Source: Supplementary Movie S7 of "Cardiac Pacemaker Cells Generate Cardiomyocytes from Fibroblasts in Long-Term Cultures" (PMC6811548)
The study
The authors isolate sinoatrial node cells (the heart's pacemaker cells) from adult guinea pigs, culture them at low density for weeks, and study the spontaneously beating cell clusters found in these cultures. They ask what the cells in the clusters are, where they come from and how they behave.

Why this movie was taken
It belongs to the tests of the clusters' properties. The text cites it for the tests with isoprenaline (a beta-adrenergic agonist) and acetylcholine (a muscarinic agonist). The text available does not say whether one or both drugs are shown, their doses, or when they are added, and the frames carry no labels. It appears to be a single-panel grey-scale phase-contrast video, with no fluorescent marker; the methods say beating was filmed this way on an inverted microscope. The culture age, time scale and spatial scale of this clip are not given. Flat fibroblast-like cells are also present in these cultures.

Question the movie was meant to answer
Does the beating of a cluster change when these drugs are applied, and if so, how?

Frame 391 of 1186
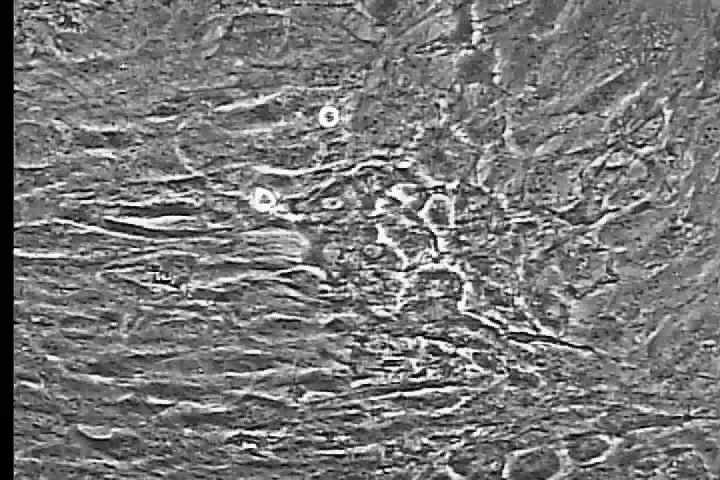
A culture grown from adult guinea-pig sinoatrial node has formed a confluent sheet, and the beating cluster sits within it: a knot of small, closely packed cells whose bright phase edges suggest they are thicker than their neighbours. Long, parallel, spindle-shaped cells run up to one flank and flatter, spread cells lie on the other. Many of these are probably fibroblast-like, but phase contrast cannot identify them. The two round, refractile bodies are probably detached or dying cells; a third, seen among the flat cells in the control segment, has gone, as a loosely held cell might at a change of medium.

In native pacemaker cells, the funny current through HCN channels, calcium currents and rhythmic calcium release from the sarcoplasmic reticulum depolarise the membrane until it fires. Calcium entry then drives contraction, and gap junctions synchronise neighbours. Isoprenaline raises cAMP through beta receptors, and in isolated guinea-pig sinoatrial cells it shortens the cycle (PMC5612473). Acetylcholine acts through M2 receptors, lowering cAMP and opening GIRK potassium channels, which slows or stops firing.

This view opens the segment labelled isoprenaline. In the control segment before it the same knot beat steadily, once every 13 frames or so, which gives it an untreated baseline. The sheet remains intact, with no obvious gaps or widespread rounding. A single still cannot show the rate.

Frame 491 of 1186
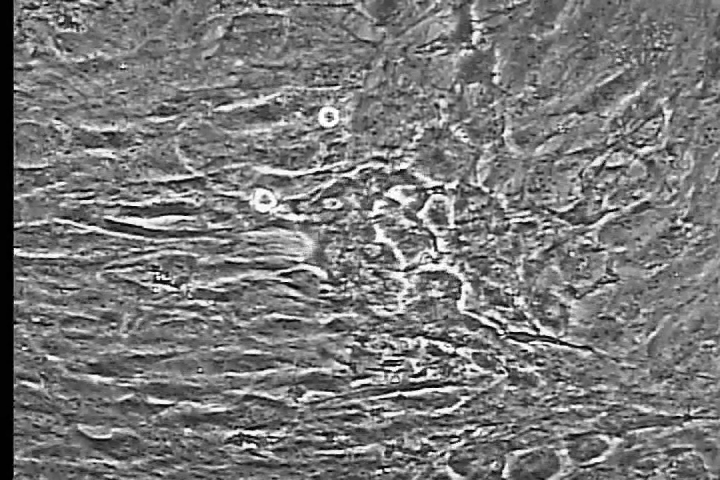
The cluster beats fast and regularly under the isoprenaline label. It twitches about ten times in this interval, once every 9 to 10 frames, and is contracting again as the interval ends. The untreated rhythm was one beat per 13 frames, so the rate is about 40% higher, provided both segments play at the same speed. In each twitch the blunt end of the finely streaked cell on the spindle-cell flank moves slightly toward the knot, the strand over the knot is drawn inward, and edges blur into combs because they move within a single interlaced frame. The round bodies and outlying sheet barely move, so this is contraction rather than migration or stage drift.

Such a twitch would follow an action potential, as calcium entry and release engage the myofilaments, with relaxation as calcium is pumped away. The streaked cell may contract itself or be pulled passively through its attachments to the cluster.

Each twitch still fills only about three frames, so most of the shortening of the cycle comes out of the rest between beats. That is what isoprenaline should do if beta receptors raise cAMP, strengthen the funny and calcium currents and steepen diastolic depolarisation, although voltage is not recorded here.

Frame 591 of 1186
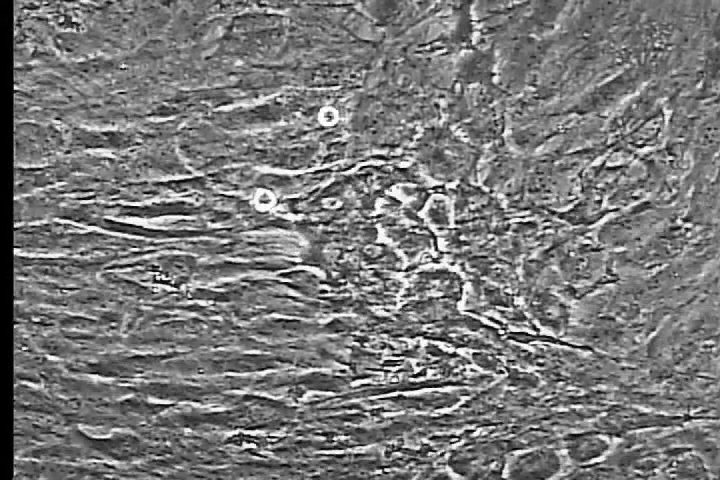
The cluster keeps up its rapid rhythm under isoprenaline, and the motion involves much of the knot together. It starts this interval already contracting, relaxes, then twitches about ten more times at the same 9 to 10 frame spacing, and ends with the streaked cell's blunt end withdrawn. The rate neither fades nor climbs compared with the interval before. Comb-like blurring appears together along the strand over the knot, at the streaked cell's tip and on the bright borders inside the knot, and these parts rise and fall in step with no lag I can resolve, while the round bodies and outlying sheet hardly move.

Near-simultaneous movement across several cells is consistent with one action potential spreading through gap junctions, although a few contracting cells could also tug passive neighbours. The withdrawn position is where the tip spends most of each cycle, so it is relaxation, and its difference from the advanced position is one of beat phase rather than lasting shortening.

The excursion of the tip and strand is about the same as in the untreated segment. The response to isoprenaline is therefore seen chiefly as rate, with no clear gain in the size of each twitch.

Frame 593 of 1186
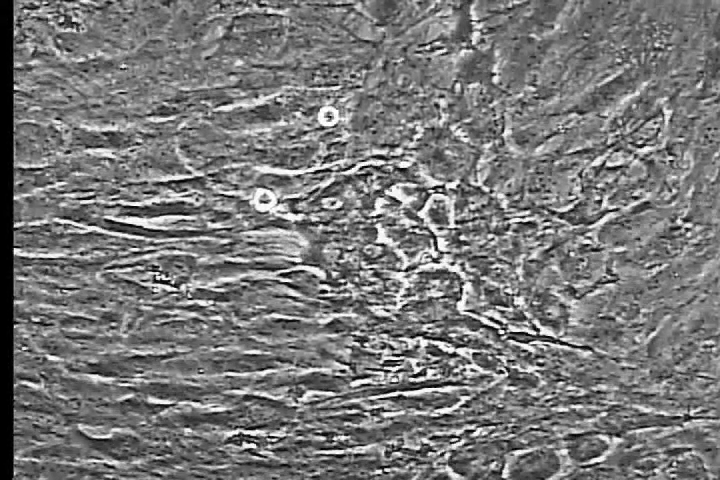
The cluster does not visibly move over these two frames. The streaked cell's blunt end stays in its withdrawn position, and the bright borders inside the knot keep their shape and sharpness, without the comb-like blurring of a twitch. The last beat peaked only about six frames earlier, well within the 9 to 10 frame cycle the cluster has been keeping under isoprenaline, so this is an ordinary rest between beats.

In native pacemaker cells, mechanical rest is not electrical silence: after calcium has been cleared from the myofilaments, the funny current, calcium currents and sodium-calcium exchange driven by local calcium release slowly depolarise the membrane toward the next action potential. The same may be happening here, but phase contrast shows movement, not voltage. With beta receptors stimulated, this slow phase is the part of the cycle expected to shorten most.

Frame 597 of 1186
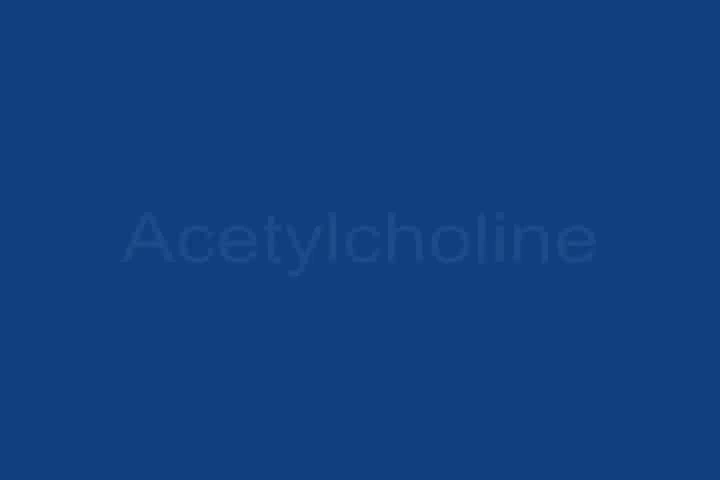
The cluster is out of view, so nothing can be said about its beating over this interval; a title card reading "Acetylcholine" is appearing and introduces the next segment. The rapid beating that has just ended was filmed under the isoprenaline label, after an untreated control, so two rhythms of this same cluster are available for comparison with what follows.

In native sinoatrial cells, M2 receptors release Gi beta-gamma subunits that open GIRK channels directly, hyperpolarising the membrane, while the alpha subunit lowers cAMP and so weakens the funny and calcium currents. Diastolic depolarisation then takes longer or fails. Longer rests or arrest in the next segment would therefore suggest working muscarinic coupling, provided it shows the same cluster; the dose and time elapsed across the cut are unknown.

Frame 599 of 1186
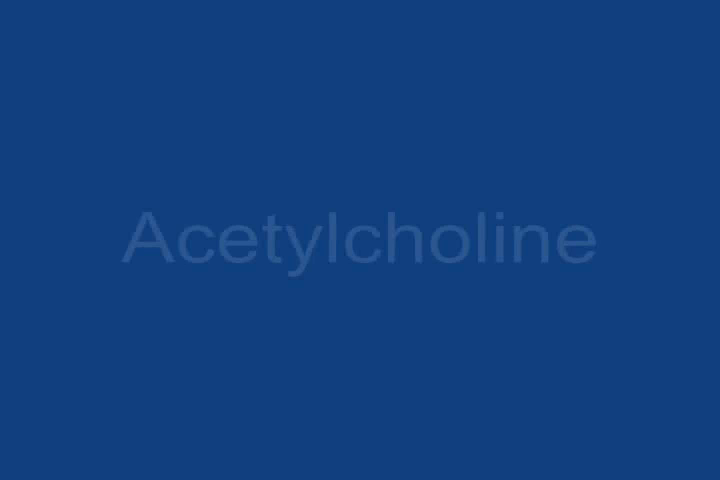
The cluster is still out of view while the "Acetylcholine" card becomes easier to read, so these two frames add nothing about its beating, and the missing movement must not be read as arrest.

The next view of the cells will need to separate two effects that both look like less movement. Slower pacemaking would lengthen the rests between twitches, whereas weaker contraction would leave the rhythm intact but shrink each excursion of the streaked cell's tip toward the knot. In native sinoatrial cells, M2 signalling chiefly slows the rate, within seconds when GIRK channels open. Stillness alone would not prove a muscarinic effect, since a medium change, cooling or damage could also quiet the cells. Recovery after washout or block by atropine would make that case stronger.

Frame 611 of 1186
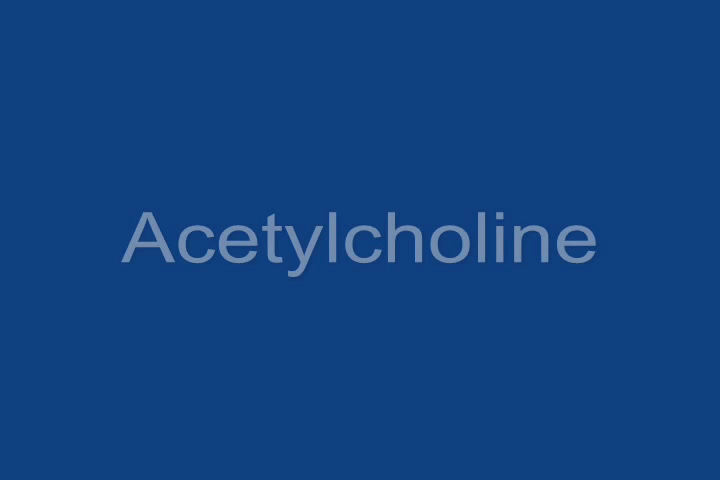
The cluster stays out of view while the "Acetylcholine" card continues to brighten, so this interval shows nothing of its beating, either continued or stopped. The card is an editing cut, so its length on screen is not a measure of how long the cells spent in the drug.

That gap matters because a muscarinic response changes with time. In native sinoatrial cells, GIRK current rises quickly when acetylcholine arrives and then partly fades as receptors and channels desensitise, and any cholinesterase present would also break the agonist down. If filming resumes late, a cluster that first stopped could already be beating again, so modest slowing, or none, would not rule out working M2 receptors. Filming that resumes before the drug arrives would instead show the cluster's rhythm before acetylcholine, a further baseline for comparison.

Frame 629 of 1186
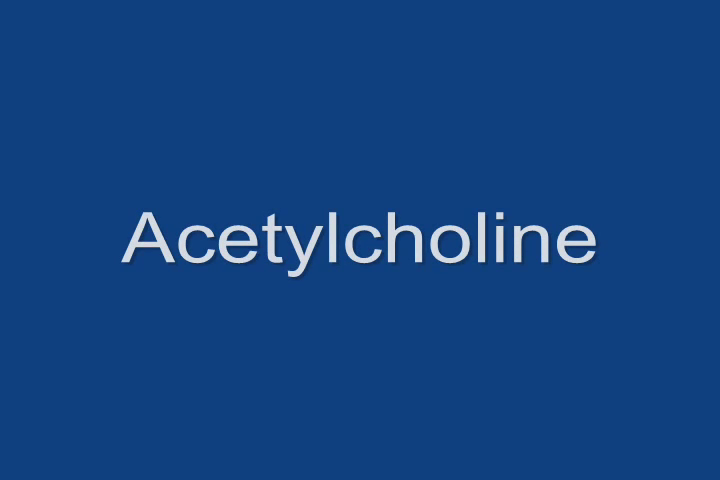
The cluster remains out of view throughout this interval while the "Acetylcholine" card keeps brightening, so its rhythm cannot be followed.

What the cells experienced before this segment will affect how it should be read. The last beating was filmed under the isoprenaline label, and if that drug was not fully washed out, cAMP could still be raised when acetylcholine arrives. In sinoatrial cells the two inputs are not simply additive: muscarinic inhibition of adenylyl cyclase has more to act on when cAMP is high, so slowing can look larger than it would from an unstimulated baseline (accentuated antagonism, PMC5037226), while the direct GIRK effect does not need raised cAMP. Some slowing could also come from fading beta stimulation alone, but that should return the cluster only to its untreated rhythm of one beat per 13 frames or so. A rate below that would need acetylcholine or some other inhibition.

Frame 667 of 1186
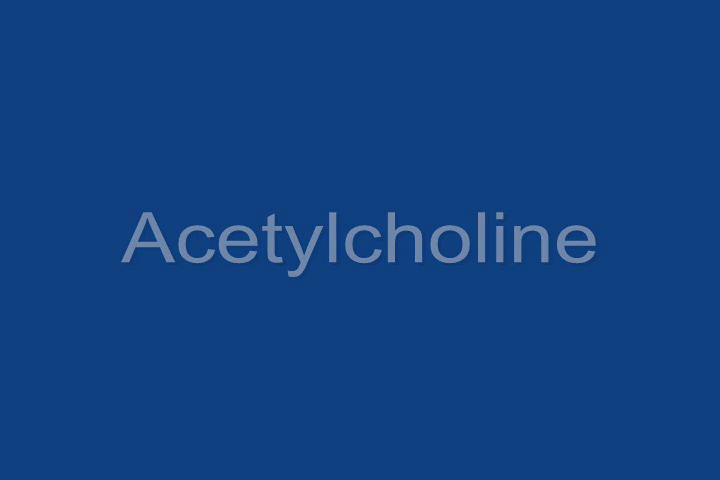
The cluster is still hidden, so its beating cannot be followed. The "Acetylcholine" card has reached full strength and is now fading, and the cells will probably be shown again soon.

One point to watch for is whether the knot still moves as a unit. In the intact sinoatrial node, cells differ in muscarinic sensitivity, so acetylcholine can silence the leading cells and let less sensitive ones take over, shifting the site where each beat starts. GIRK opening also lowers membrane resistance, so current from one cell depolarises its neighbours less, and conduction can fail. If this cluster behaves similarly, some cells might keep twitching while others rest, or the twitch might start elsewhere in the knot. Complete, simultaneous stillness would suggest instead that every potential pacemaker cell was suppressed, or that a single driver had stopped with no other cell able to replace it.

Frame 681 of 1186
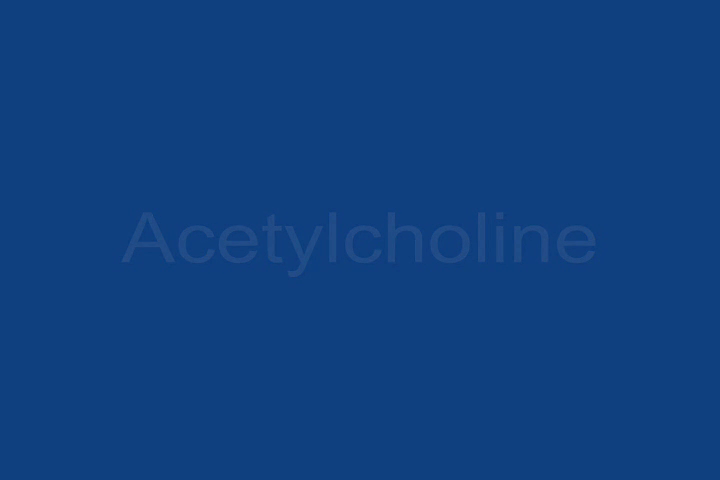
The cluster is still out of view, so its response to acetylcholine remains unknown. The card has almost faded out, and no cells have appeared behind it yet.

If the next segment shows stillness, the position in which the knot stops will be informative. In native sinoatrial cells, GIRK opening holds the membrane near the potassium equilibrium potential, so calcium channels stay shut and the myofilaments relax. Muscarinic arrest should therefore leave the streaked cell's blunt end withdrawn from the knot, as in the rests between the earlier beats. A cluster stopped with that end drawn in would point instead to sustained shortening, for example from calcium overload or injury. This comparison works only if the same cluster returns in the same field and focus.

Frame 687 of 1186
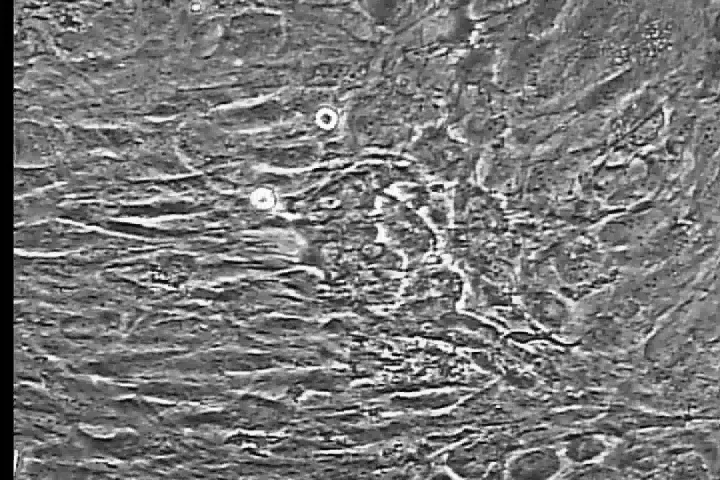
The same cluster is back in view in nearly the same field. The knot, the arching strand over it, the streaked cell on the spindle-cell flank and both round bodies are all recognisable, so its behaviour under the acetylcholine label can be compared with its own control and isoprenaline rhythms. The bright borders inside the knot look different, but so do the flatter cells well outside it, so focus, fluid level or elapsed time between recordings probably contributes and the change cannot be credited to acetylcholine. The sheet shows no new gaps or widespread rounding, which argues against gross injury or detachment across the cut. The round bodies have also stayed put, so they are either firmly stuck or any change of medium was gentle.

The cells show no obvious comb-like blurring in this single view, so the cluster is probably between twitches or paused, but one still cannot distinguish diastole from muscarinic arrest. Nor does the card prove that acetylcholine has reached the cells: if it is added during this segment, M2 receptors may still be unoccupied here. The test is whether the streaked cell's tip moves again, and after how long a rest.

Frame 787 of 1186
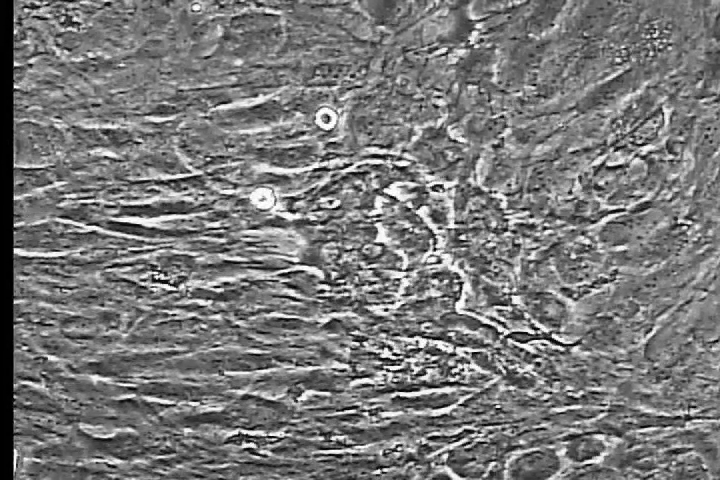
The cluster has stopped contracting under acetylcholine. The streaked cell's blunt end holds the same position throughout, with a dark gap between it and the knot, and neither the strand over the knot nor the bright borders inside it shift or show comb-like blurring. A stretch of this length held about ten beats under isoprenaline and seven or eight in the untreated control. Since each twitch lasts at least three frames, none would slip past over this run.

The knot rests relaxed and without lasting shortening, which fits M2 receptors opening GIRK channels and holding the membrane too negative to reach threshold, so no calcium enters to drive contraction. No part of the knot twitches independently, so there is no sign of a substitute pacemaker taking over. The intact sheet argues against gross injury.

Loss of isoprenaline cannot by itself explain the stop, because the cluster beat steadily before that drug was given. Stillness still cannot separate silent membranes from action potentials too weak to move the cells, and no vehicle or atropine control is shown.

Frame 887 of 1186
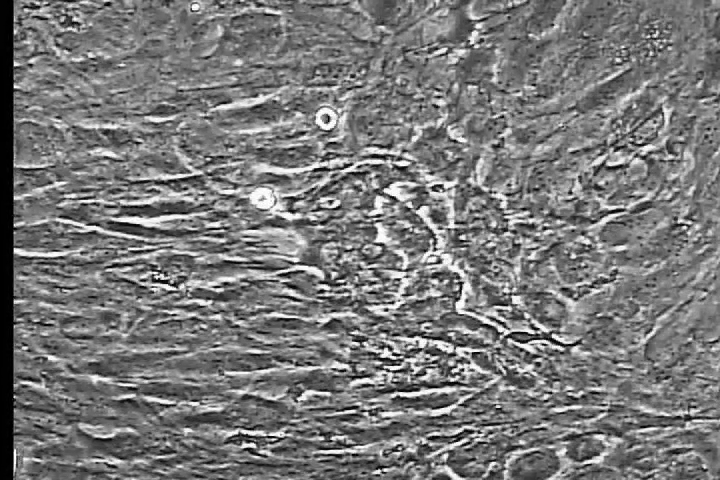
The cluster stays arrested under the acetylcholine label, with the streaked cell's blunt end withdrawn and the gap beside it, the strand and the bright borders inside the knot all unchanged. Stillness now spans two successive stretches, together long enough for about 21 beats at the isoprenaline rate or 15 at the untreated rate, and not one twitch occurs. A rhythm slowed so far that its whole cycle outlasts this segment is the only beating it leaves possible.

The cells show no sign of escape. In native sinoatrial cells, GIRK current partly fades during continued acetylcholine and beating can resume; here M2 inhibition, if it is the cause, is probably still holding diastolic depolarisation below threshold. The resting position does not creep inward either, which argues against developing contracture. Only renewed beating, ideally after washout, would show that the quiet is reversible rather than lost pacemaking.

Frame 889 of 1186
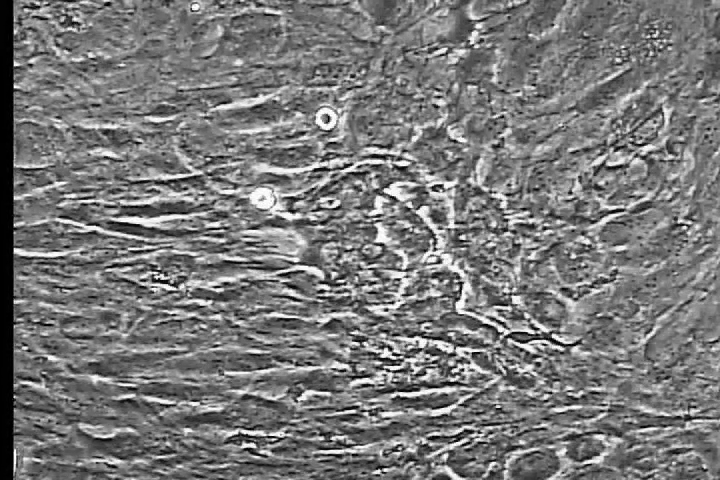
The cluster does not visibly move over these two frames. The streaked cell's blunt end stays withdrawn, the dark gap beside it stays open, and the bright borders inside the knot stay sharp. An interval this short could fall within a single diastole even in a freely beating cluster, so it adds almost nothing to the case for muscarinic slowing or arrest, which still rests on the two longer quiet stretches before it.

The cells have kept the relaxed position they held between beats before the card, so calcium around the myofilaments is probably still low. That fits membranes held below threshold by GIRK current, but phase contrast cannot show whether small, subthreshold depolarisations continue. Nor does it show whether the quiet can be reversed: beating has not returned, and no washout or atropine has been shown.

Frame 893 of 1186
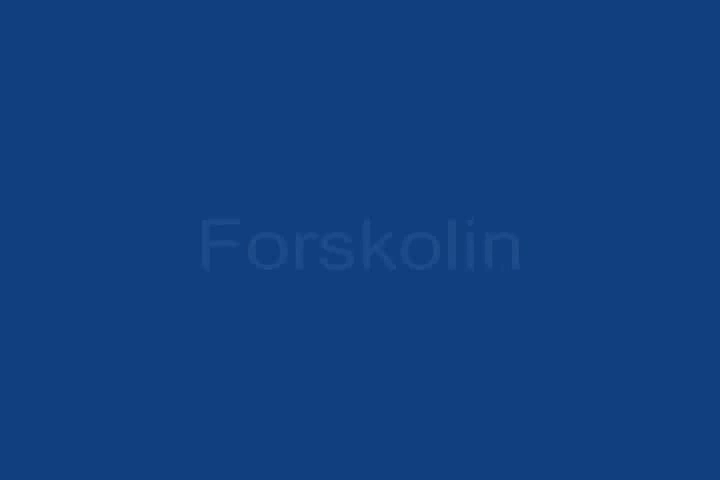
The cluster is hidden again, so its beating cannot be followed, but a card reading "Forskolin" is appearing. The acetylcholine segment therefore ended with no visible recovery, and my notes, which considered only isoprenaline and acetylcholine, need widening.

Forskolin activates most adenylyl cyclases directly, bypassing beta receptors. In native sinoatrial cells, the resulting cAMP binds HCN channels and strengthens the funny current, while PKA increases L-type calcium current and speeds calcium cycling, so diastolic depolarisation reaches threshold sooner.

If the same cluster resumes beating, its quiet was reversible and its pacemaking machinery survived. What drove the recovery would depend on whether acetylcholine was washed out, which the card does not say. If it was still present, raised cAMP could offset Gi inhibition of cyclase but would not close GIRK channels, so continued stillness would fit a dominant GIRK effect. After washout, recovery alone would not prove a forskolin effect; beating faster than its own baseline would be stronger evidence.

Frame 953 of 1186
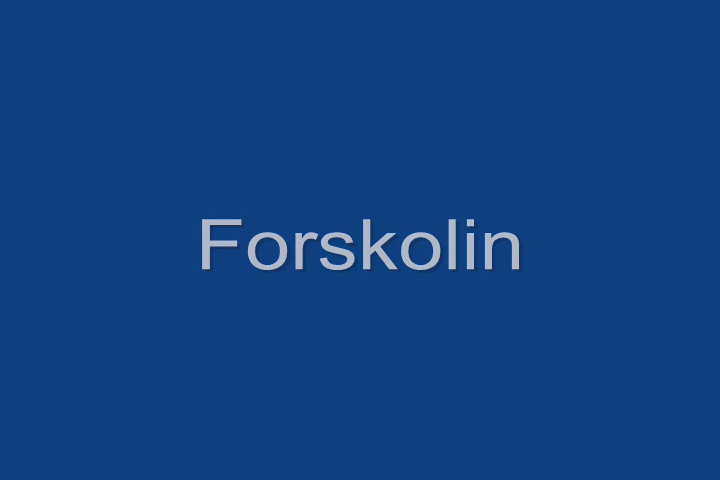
The cluster is still hidden, so whether its beating has returned after acetylcholine is unknown. The "Forskolin" card has reached full strength and is now fading, so the cells will probably be shown again soon.

Besides rate, the shape of each twitch will be worth watching. In cardiac muscle, raised cAMP lets PKA phosphorylate phospholamban, which frees the SERCA pump to refill the sarcoplasmic reticulum faster, so beats tend to become stronger and relax sooner. If the cluster works this way, the streaked cell's tip should move further toward the knot and withdraw quickly, as well as more often. These cells may hold little reticulum after weeks in culture, in which case rate could rise with little change in excursion, which is what isoprenaline appeared to do here.

This cluster already beat about 40% faster under isoprenaline than untreated, so its beta receptors probably still reach the pacemaker through cAMP. Forskolin bypasses the receptor, so a similar quickening would place the response at or below cAMP.

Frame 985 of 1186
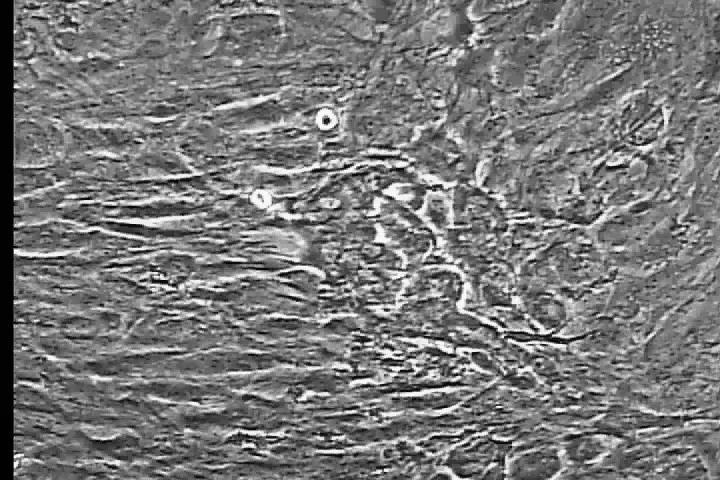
The same cluster returns under the forskolin label, with the knot, its overlying strand, the streaked cell and both round bodies recognisable. Its response can therefore be compared with its own quiet state under acetylcholine. The streaked cell's blunt end appears withdrawn, with the dark gap beside it open and no obvious comb-like blurring, so the cluster is probably relaxed. One view cannot tell a rest between beats from continued arrest, and forskolin may not yet have acted, because cAMP must first accumulate.

Forskolin needs no receptor, so it probably raises cAMP in the surrounding fibroblast-like cells too. In other fibroblasts, sustained cAMP inhibits RhoA and loosens stress fibres, usually over minutes or longer, which could change the load on the cluster and so its excursion. The spindle cells show no obvious retraction here, so a change in beat frequency would be a cleaner sign of altered pacemaking than a larger twitch.

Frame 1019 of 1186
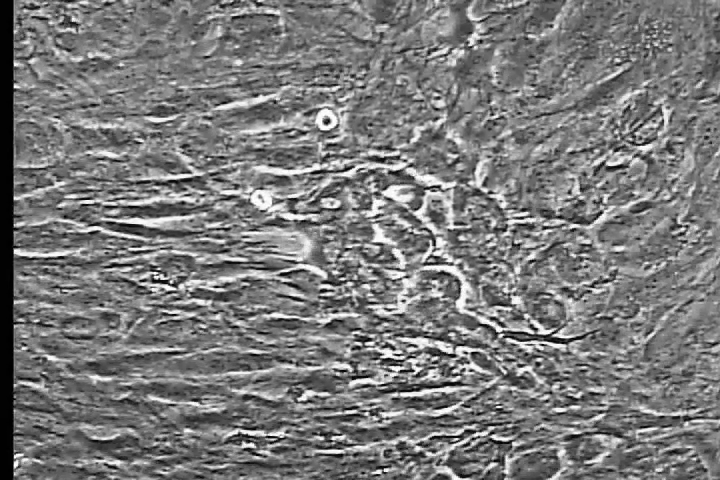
The cluster is beating again under the forskolin label, so the quiet under acetylcholine was reversible and its pacemaking and contractile machinery survived. The streaked cell's blunt end starts withdrawn, then advances toward the knot and draws back, and does so three times before advancing a fourth time as the interval ends, with comb-like blurring on the moves. The round bodies stay nearly still, while the strand and the bright borders inside the knot shift with the tip, so the motion again involves much of the cluster. The withdrawn view opening this segment was a rest between beats.

The twitches come once every 10 to 11 frames. That is faster than the untreated control, at one per 13 frames, and a little slower than under isoprenaline, at one per 9 to 10, as expected if forskolin's cAMP strengthens the funny and calcium currents. If acetylcholine was washed out, its removal alone could have restarted beating, but it should not by itself lift the rate above the untreated one. If it remained, raised cAMP may have helped overcome a partly faded GIRK effect.

